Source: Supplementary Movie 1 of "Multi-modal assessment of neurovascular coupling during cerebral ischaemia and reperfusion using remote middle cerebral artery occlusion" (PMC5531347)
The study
In anaesthetised, ventilated male Wistar rats held in a stereotaxic frame, the authors use a long silicon-tipped filament, pushed through a guide cannula in the common carotid artery, to block the middle cerebral artery (MCA) remotely. This lets them record blood flow, oxygen and neuronal activity without moving the animal.

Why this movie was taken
To record the brain surface while the MCA is occluded remotely. It shows one craniotomy (nominally 4 mm × 4 mm) over the right somatosensory cortex, the side of the occlusion, by Laser Speckle Contrast Imaging. This is a label-free greyscale map of cerebral blood flow; brighter should mean faster flow. The right common carotid artery was already ligated before recording. The filament is advanced during the clip. The printed clock runs from 350 s to 490 s, one frame per second; axes appear to be in pixels, with no scale bar. Which rat cohort was filmed is not stated.

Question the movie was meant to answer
How does blood flow at the cortical surface behave over time when the filament is advanced, and where in the field?

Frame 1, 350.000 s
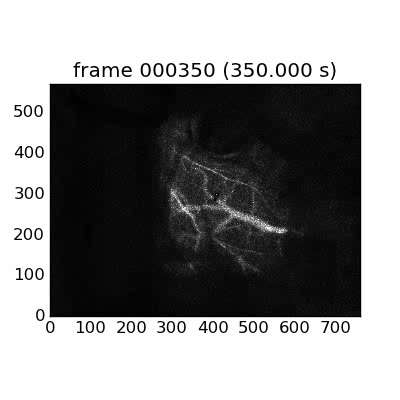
The somatosensory cortex lives on a continuous blood supply, because its neurons hold almost no fuel in reserve. Pial arteries branch over its surface and send penetrating arterioles down to the capillaries, and surface veins collect the return. In rats, MCA branches supply most of this territory, while pial anastomoses link them to anterior and posterior cerebral artery branches. Smooth muscle, endothelium, astrocytes and neurons together tune vessel calibre to demand. The filament will test this network by blocking the MCA at its origin, leaving collaterals as the main alternative route.

For now the cortex is perfused, even though its common carotid is already tied; the circle of Willis is presumably making up the supply. Blood moves fastest through a thick trunk with several tributaries or branches, and through a second vessel beside its thin end. A long, slender vessel also carries flow, and the tissue between vessels gives a weak, grainy signal from slower microvascular flow. Speckle contrast alone does not separate arteries from veins: the trunk's width and converging branches would suit a draining vein, whereas the slender, straighter vessel could be an artery. This frame is the reference for what follows, though not a truly normal baseline, given the ligation.

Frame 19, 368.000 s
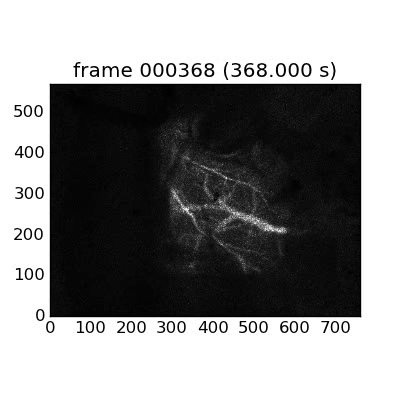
The cortex keeps its perfusion through these 18 seconds. The thick trunk, its branches, the second vessel beside its thin end and the long slender vessel all still carry fast flow, and the parenchyma between them keeps its weak microvascular signal. Individual branches look slightly stronger or fainter from second to second, but none of these changes lasts or spreads, so they are better explained by speckle noise, perhaps with some pulse or ventilation effects, than by a change in supply.

If the filament has begun to move, it has probably not yet obstructed the MCA's origin. In other rat studies, blocking that origin lowers cortical flow within seconds, too fast for smooth muscle to hide unless collaterals are unusually strong. Steady flow also suggests that the route bypassing the tied carotid is stable, although small changes would be missed by eye. Nothing here yet settles which vessels are arteries and which are veins.

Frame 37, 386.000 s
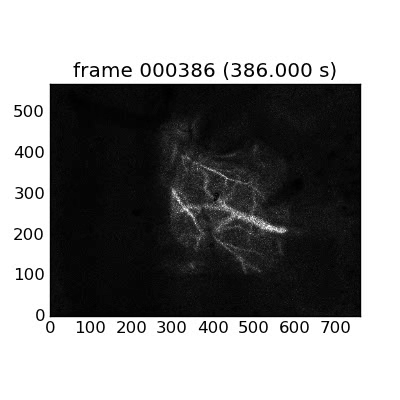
The cortex is still being supplied without visible interruption, now 36 seconds into the clip. The thick trunk, its branches, the vessel beside its thin end and the long slender vessel all keep their fast flow. The parenchyma between them holds its weak signal, and the small differences in brightness come and go between neighbouring seconds. The MCA is therefore probably still open, wherever the filament tip now lies. A partial narrowing that autoregulation or collaterals could offset cannot be excluded.

Several fine side vessels span the tissue between the slender vessel and the trunk. If the first is an artery and the second a vein, they should not join directly; blood would pass through penetrating arterioles and capillaries before being collected. The fine vessels would then be branches of one or the other that merely appear to meet in this flat projection, but the flow map cannot confirm that.

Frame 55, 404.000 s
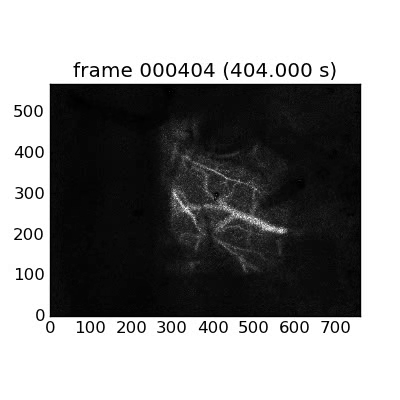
The cortex is still perfused at 54 seconds into the clip, with no lasting change in supply. The trunk, the vessel beside its thin end and the slender vessel all keep their fast flow, and the parenchyma holds its weak microvascular signal. The slender vessel looks fainter for a few seconds midway but is clear again by 404 s. A dip that small and brief, with no matching fall in the tissue or trunk, is more likely speckle noise or slight motion than the start of occlusion.

The MCA therefore probably remains open. If its origin does close, the fall should be sustained and should involve arteries, tissue and draining veins together, because they carry the same blood in series. Tissue nearest the anastomoses with the anterior cerebral artery would probably be best protected, so an uneven loss across the field would point to collateral supply.

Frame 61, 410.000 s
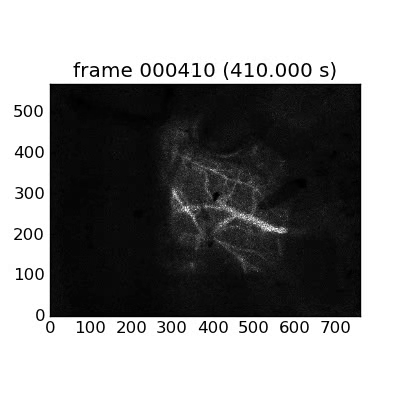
The cortex is still perfused, and no vessel is losing flow in a way that lasts. The slender vessel looks patchy at about 406–407 s, but over 405–410 s its average signal matches the earlier part of the clip. It stood out just as poorly near 385 and 397 s and recovered, and 404 s was one of its brightest moments. The trunk and the vessel beside its thin end keep their fast flow.

The parenchyma moves slightly the other way, its signal averaging about 8% higher than before, which makes a thin vessel harder to pick out. Dilating arterioles could do this. So could slight movement of the tissue, which speckle imaging can read as flow (PMC10112282), and brief rises of this kind near 355 and 376 s came and went. A narrowing of the MCA that lowered its flow should dim arteries and then tissue, so nothing here shows that obstruction has begun. A small narrowing offset by arteriolar dilation cannot be excluded.

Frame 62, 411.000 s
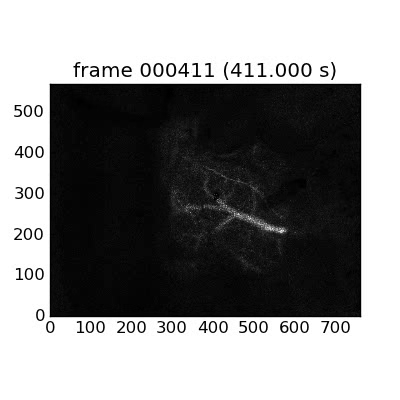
The cortex loses much of its blood flow within about one second, probably because the filament has now blocked the MCA's origin. Parenchymal signal falls to roughly half across most of the field, and a little less toward the trunk's thick end. The vessel beside the trunk's thin end drops to under a third, and the fan of fine vessels on the far side of the trunk from the slender vessel to about 40%. So sudden and widespread a fall suggests lost inflow pressure rather than gradual constriction by smooth muscle. Movement is a poor explanation, because it usually raises apparent flow in speckle imaging. One frame, however, cannot show that the fall will last.

The vessels do not fall together. The trunk still keeps about three quarters or more of its signal, as expected of a vein that is still draining blood from capillaries whose feeding arteries have just lost pressure. The vessel beside its thin end, which falls most, is a strong candidate for an MCA branch. The slender vessel keeps about half, so it may be an artery with some other inflow.

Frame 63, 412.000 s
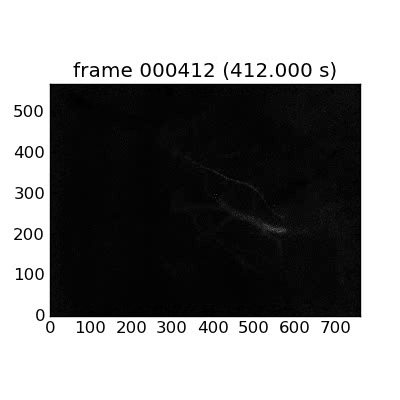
The cortex loses still more perfusion, so the fall at 411 s was the start of a deepening ischaemia rather than a one-second flicker. MCA occlusion remains the likeliest cause, although one field cannot exclude a systemic pressure fall. Parenchymal signal is almost gone over most of the window, which means very slow microvascular flow, not necessarily none; it is best kept toward the trunk's thick end. A spreading depolarisation with vasoconstriction would cross the cortex at only millimetres per minute, too slowly to explain this.

The trunk now dims strongly, to about a sixth of its signal along its middle, and its side branches nearly vanish. That delayed fall fits a vein whose upstream tissue now delivers less blood. The slender vessel instead persists as a continuous thin line at about a fifth of its earlier signal, while the vessel beside the trunk's thin end keeps under a tenth. The slender vessel is also traceable further toward the trunk's thick end than at 411 s, so uniform dimming of the image is not the explanation. It is probably an artery with residual or collateral inflow, perhaps from the anterior cerebral artery, but flow direction cannot be read here.

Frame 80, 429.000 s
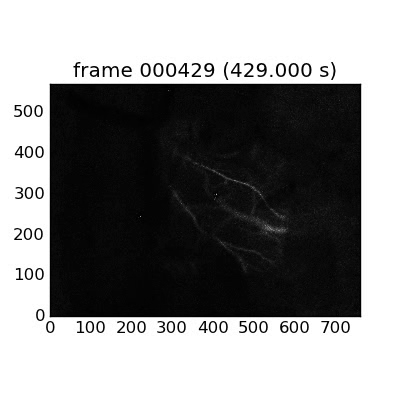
The cortex regains part of its flow after a trough at 413–415 s, most likely because pial collaterals refill the arterial tree beyond the block. The forked vessel beside the trunk's thin end is faintly traceable again by 414 s, and the slender vessel strengthens from 416 s. The trunk is still dimming at 415 s and its side branches return later still. That lag of one to a few seconds fits veins waiting for blood to cross the capillaries, and suggests that both thinner vessels are arteries. By 420 s most vessels have made half of their recovery.

Recovery slows after about 423 s and stays incomplete and uneven. The slender vessel returns to about half its earlier signal, but the forked vessel's stretch beside the trunk's thin end reaches only about a quarter. Tissue regains roughly a quarter near that thin end and about half toward the trunk's thick end. On that same side, the slender vessel now has a clear continuation that was barely visible before the block, so its flow has probably risen there. In other rats, ACA–MCA anastomoses with little or no visible flow carry blood retrogradely immediately after distal MCA occlusion (PMC7067739). This pattern suggests inflow from the thick-end side, although flow direction is not visible. A leaking seal or rising systemic pressure could add to the recovery.

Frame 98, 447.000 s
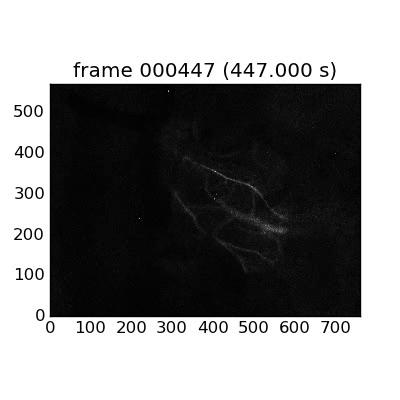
The cortex stays ischaemic but keeps gaining a little flow over these 18 seconds, with no second collapse. The slender vessel, the branches of the forked vessel and the parenchyma each strengthen by roughly 10%, and the trunk, probably as venous drainage, follows. The gain is too gradual to see between neighbouring seconds, but it is shared across the network. The forked vessel's stretch beside the trunk's thin end hardly changes, and the parenchyma remains dim.

The fast refilling has given way to slow adjustment. Residual inflow, probably through pial anastomoses, meets a network whose arterioles may still be dilating, but vessel calibre is not measured here. A slow rise in systemic pressure or a slightly loosening seal could look the same.

No front of altered flow crosses the field, so this interval gives no sign of a spreading depolarisation. In other ischaemia studies, neurons can fall silent before they depolarise, so the returning flow does not establish that they are still working.

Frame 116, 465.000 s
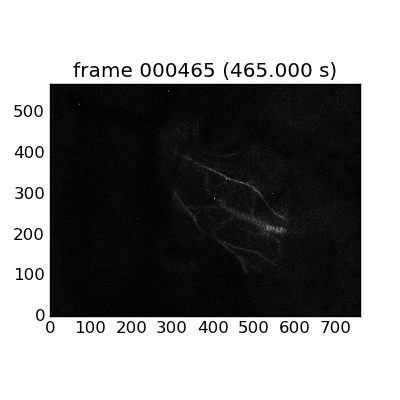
The cortex continues to gain flow very slowly, now 54 seconds after the abrupt fall, with no renewed collapse. Parenchymal signal averages about 7% higher by 465 s than at 447 s, and the slender vessel and trunk are slightly stronger too, while the stretch of the forked vessel beside the trunk's thin end is unchanged. The forked vessel's small dip around 456 s is within the flicker. Tissue and most surface vessels remain well below their earlier level.

This makes a slipped filament unlikely, since reopening the MCA should raise flow sharply across the field. It fits a lasting block with a limited bypass, probably collateral, that is opening a little further, although a small leak past the tip would look the same. The tissue is probably extracting more oxygen from each unit of blood, which this flow map cannot show.

No front of altered flow crosses the field. Spreading depolarisations move at about 2–5 mm per minute (PMC9012276), so one could take a minute or more to cross this window, and one starting elsewhere might not have arrived. Its absence so far does not mean the cortex is safe.

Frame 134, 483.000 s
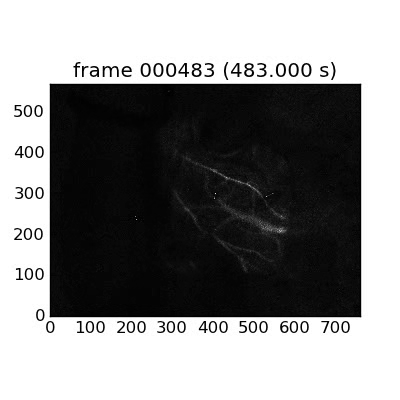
The cortex remains ischaemic 72 seconds after the abrupt fall, but its network gains a little more flow. After a shared dip at about 472–475 s, the slender vessel and the trunk rise to just over 10% above their level at 465 s, and the forked vessel's branches, the trunk's tributaries and the parenchyma also strengthen. The forked vessel's stretch beside the trunk's thin end barely changes. Because arteries, tissue and probable veins rise together, a small increase in collateral inflow or a fall in arteriolar resistance is more likely than noise, although systemic pressure could also drift.

The parenchyma still has less than half its earlier signal, so visible flow in surface arteries does not mean that the capillary bed is adequately supplied. In other stroke models, partly perfused cortex can stay viable for a time while its neurons are silenced, but this speckle map is not calibrated to place the tissue above or below such thresholds. Still no front of altered flow crosses the field, so a spreading depolarisation remains undetected here.

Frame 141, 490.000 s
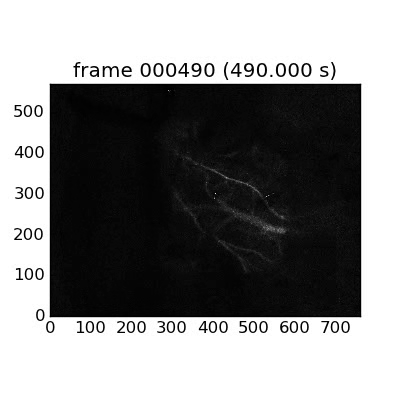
The cortex ends the clip still ischaemic but perfused, 79 seconds after the abrupt fall. The slender vessel slips by about a tenth between 483 and 490 s, and the forked vessel's stretch beside the trunk's thin end also weakens. A dip of similar size at about 472–475 s reversed, so this does not establish a new decline, and most vessels remain above their level of the 430s.

Across the movie, flow collapsed within seconds, partly returned over roughly ten, then crept up by about another fifth. That sequence fits a sudden loss of MCA inflow followed by limited, slowly improving collateral refilling, though an imperfect seal remains possible. Tissue near the trunk's thin end ends with only about a fifth of its earlier signal, but more than half remains toward the thick end, where the slender vessel's continuation is also strong. That gradient suggests the bypass enters from the thick-end side and loses pressure on its way across the window. No spreading front appears before the clip ends, and reperfusion is not shown, so the tissue's fate stays open.

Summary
The somatosensory cortex depends on continuous flow from pial arteries through penetrating arterioles and capillaries to surface veins. With the carotid already tied, it stayed perfused from 350 to 410 s, presumably through the circle of Willis. Flow then collapsed at 411–412 s. The forked vessel fell first, to under a third at 411 s, while the trunk still carried most of its flow; by 412 s tissue signal had almost vanished and the trunk had dimmed too. MCA block is the likeliest cause, since the fall was too fast and widespread for a spreading depolarisation.

After a trough at 413–415 s, flow partly returned, mostly by 425–430 s. The thin vessels, probably arteries, began to recover one to a few seconds before the trunk, probably a vein. Collateral refilling is my preferred explanation, though an imperfect seal or a pressure change could contribute. From 430 s to the end, flow stayed low but crept up by about a fifth. No spreading front or reperfusion appeared.

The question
The movie answers this clearly for the time course, and fairly well for location. Flow is steady until 410 s, collapses within two seconds, partly rebounds over about ten, then rises slowly but stays well below its earlier level. The whole window is affected, but unevenly. At the end, tissue near the trunk's thin end keeps about a fifth of its earlier signal, rising to more than half toward the thick end. The slender vessel keeps about two thirds, and the forked vessel's stretch beside the trunk's thin end about a quarter. Signal outside the window, beyond the trunk's thick end, fell much less, which argues against a systemic pressure fall without excluding it. The thick end probably points toward the midline, as comparable large vessels do in this paper's two-hemisphere movie, so the gradient fits MCA territory grading toward anterior cerebral supply. The movie gives no filament position, systemic pressure, flow direction, calibrated flow or opposite hemisphere, so it cannot prove the cause of each step or identify the vessels.

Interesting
First, the slender vessel gains a continuation toward the trunk's thick end. It stands out faintly from its surroundings before the block and two to five times more strongly at 430–490 s, so darker tissue alone does not unmask it. In the paper's reperfusion movie, which shows the same vessel pattern, this stretch is bright during occlusion and fades within about 15 s of restored flow. A pial anastomosis with little flow until MCA pressure falls is my favoured reading, and other rats show such segments appearing immediately after distal MCA occlusion with reversed flow (PMC7067739). I am confident that its flow rises, and moderately confident of the cause. Two-photon line scans would show direction.

Second, the forked vessel is preserved unevenly: about a quarter of its signal remains beside the trunk's thin end, but half to two thirds in its branches, best in the one heading toward the thick-end side. Retrograde filling from the branch ends would do this. My confidence is moderate, because tissue and overlapping veins add to the signal; vessel labelling with line scans would test it.

Third, the trunk lags the thin vessels both when flow falls and when it starts to return. Capillary transit from artery to vein is plausible, with moderate confidence, since the lag is only one to a few seconds at one frame per second. Faster imaging or a fluorescent bolus would test it, repeated across animals.

